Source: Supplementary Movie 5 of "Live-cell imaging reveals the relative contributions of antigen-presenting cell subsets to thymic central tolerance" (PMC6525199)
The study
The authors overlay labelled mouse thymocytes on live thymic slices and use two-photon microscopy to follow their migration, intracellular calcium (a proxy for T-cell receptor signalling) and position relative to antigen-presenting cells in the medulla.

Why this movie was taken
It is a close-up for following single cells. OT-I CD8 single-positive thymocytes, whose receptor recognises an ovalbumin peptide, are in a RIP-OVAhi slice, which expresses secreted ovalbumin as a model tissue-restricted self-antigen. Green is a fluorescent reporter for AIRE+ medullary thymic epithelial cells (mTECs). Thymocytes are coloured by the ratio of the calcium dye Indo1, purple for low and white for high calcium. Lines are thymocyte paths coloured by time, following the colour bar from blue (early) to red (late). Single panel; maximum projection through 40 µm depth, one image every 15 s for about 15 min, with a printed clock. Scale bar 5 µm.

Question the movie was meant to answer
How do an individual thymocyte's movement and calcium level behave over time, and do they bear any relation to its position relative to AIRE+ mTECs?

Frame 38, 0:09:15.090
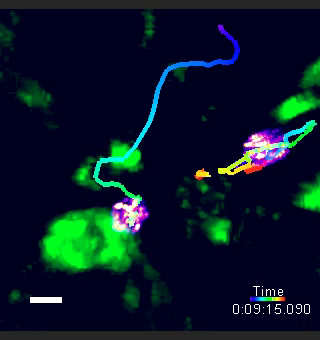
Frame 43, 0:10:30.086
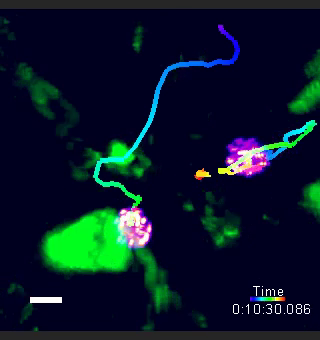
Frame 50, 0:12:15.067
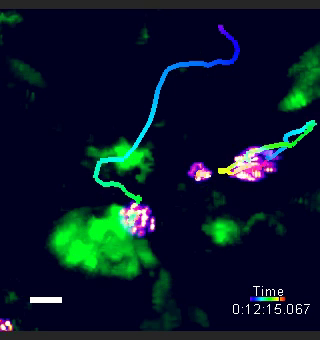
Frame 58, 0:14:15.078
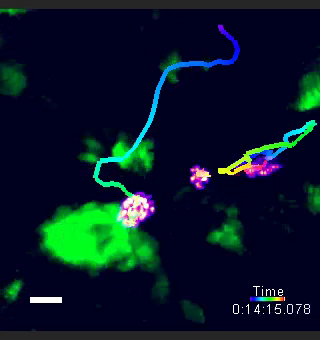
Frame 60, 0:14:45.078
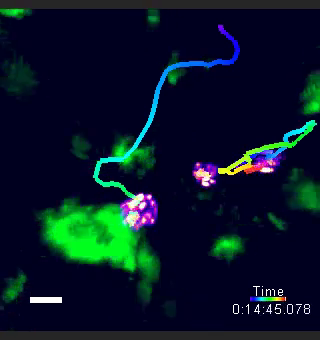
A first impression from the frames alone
A thymocyte end stays in place and appears to separate, keeping its own calcium level. Seen: no piece is present at 10:30. By 10:45 the second thymocyte reaches several micrometres further and has a distinct lump at its far end. The lump stays almost still while the body moves, a neck is visible at 11:45, and the two are separate from 12:00 to the end. The piece holds Indo1 and keeps a raised ratio while the main body's ratio falls. Inference: a T cell may shed a sealed fragment from an anchored front, perhaps still bound to an unlabelled presenting cell. A second thymocyte entering from another depth and briefly overlapping would look the same, and the lump's appearance within one 15 s interval keeps that open.

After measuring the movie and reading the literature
Small bright piece beside a thymocyte: probably another cell
In one event, a small bright object appears at the tip of a moving immune cell and then stands apart from it; a second, partly imaged cell is the more likely reading, but a shed piece cannot be ruled out because the deciding depth images are not in the movie.

A thymocyte that sheds a living piece of itself would matter, because it could leave receptor and cytoplasm on a presenting cell. The tests that would show it, continuity in depth and a nucleus or its absence, cannot be run on this masked projection. What follows concerns one event in one of two followed cells.

The object is real. Its site is empty in all 43 frames to 10:30 and filled from 10:45. From 12:00 a spot 3-4 µm across stands apart from the second thymocyte and moves by only about 0.4 µm (s.d.) to the end. The first reader's steady lump needs correcting: at 11:00 there is a single compact outline, and the lump is back at 11:15.

Is it a piece of the cell or a neighbour? I tested whether the body shrinks on separation. It does not: the body stays at 0.97 of its earlier area in frames 44-50 while the sum rises to 1.26. But the control counts against using this. Unsplit cells gain as much in 5 of 7 earlier windows of the same cell and 1 of 46 of the first thymocyte. Outline area is too variable to decide.

Three weaker observations favour a neighbour. The body's centre moves towards the site and back, so it could cover and uncover another cell. The overlay starts a separate track for the object at about frame 45, before the gap, though that may be a manual choice. And in Movie 7 an isolated cell appears mid-field within one interval, once, at frame 40, while touching neighbours there merge and part with a waist. I saw no shed piece in four other movies, viewed only in part. Against a neighbour stand the coincidence with the advancing tip, the small size and the normal-sized outline at 11:00.

The calcium contrast is slight: display redness 156±8 for the piece, 138±22 and falling for the body, as the body's outline also shrinks. Independent signalling is not shown.

The paper draws the small track in Fig. 1h; Fig. 4 and Supplementary Figs 1-2 do not show the event. The nearest opened work describes T-cell particles of 20-500 nm left on antigen surfaces.

I judge a second, partly imaged cell most likely (about 58%), shedding about 24%, a hidden tether about 11%. The z-stack at frames 43-50 with unmasked CellTracker signal is the next step, limited by its 5 µm spacing.

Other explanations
(a) True shedding of a 3-4 µm sealed fragment from an anchored tip: about 24%. For: place and timing, narrowing at frame 48, immobility (0.4 µm s.d.), small size, compact frame 45. Against: own track; no repeat found in 4 partly searched movies; known T-cell microvilli particles are 20-500 nm. Untested: membrane, nucleus, depth.
(b) Still one cell, joined by a tether below the manual surface threshold (Methods): about 11%. For: outline fluctuates greatly without splitting and halves in frames 51-60. Against: no signal seen in the gap in any of the 12 frames 49-60, though the display is masked.
(c) Debris, apoptotic body or dye in an unlabelled phagocyte: about 5%. For: small, still. Against: absent in all 43 earlier frames.
(d) Segmentation or display glitch: about 2%. Against: 17 frames of persistence. No splice: frame differences show no outlier near 43-49; the first thymocyte's area is steady in frames 43-49 (893-1077 px).

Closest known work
Nearest opened: PMC6128830 (passages). T cells leave T-cell-receptor-rich microvilli particles behind on antigen-bearing surfaces as they move on. Same: material left by a moving, antigen-engaged T cell. Differs: 20-500 nm particles, not a 3-4 µm dye-filled body. What would be left as new is only that large size and dye retention, if it is a fragment, which is unproven.
PMC6525199 (opened): same movie; draws the separate track in Fig. 1h, no discussion found.
PMC3660248 (opened, passages): Indo-1 and death in thymic slices; phagocytes may engulf the entire cell before blebbing, against free apoptotic pieces.
PMC6957271 (opened, passages): OT-I thymocyte death in RIP-mOVA slices in contact with or inside phagocytes; no living-cell fragment in passages read.
PMC10205730 (abstract only): receptor shedding in microvilli after activation.
PMC11473597 (abstract only): migrasomes grow to microscale vesicles on retraction fibres; here the piece is at an advancing tip.

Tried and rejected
Area conservation as proof of a second cell: I first gave it weight, then ran the control; unsplit cells reach the same gain in 5 of 7 and 1 of 46 overlapping windows, so it is withdrawn as a deciding test. Earlier presence of the piece: none in frames 1-43, but the display is masked, so a dim cell is not excluded. Automatic birth detector: on Movie 5 it found only this object, but at frame 49 (separation) and not at 44; on Movie 7 its list is mostly merges and splits, so a manual window was used. Coarse detector on Movies 2 and 4: 2 and 6 mid-field births, given no weight because tracks and white overlays contaminate the masks. A small lasting object beside the Movie 7 cluster could not be isolated. Independent calcium in the piece: confounded by saturation and thickness.

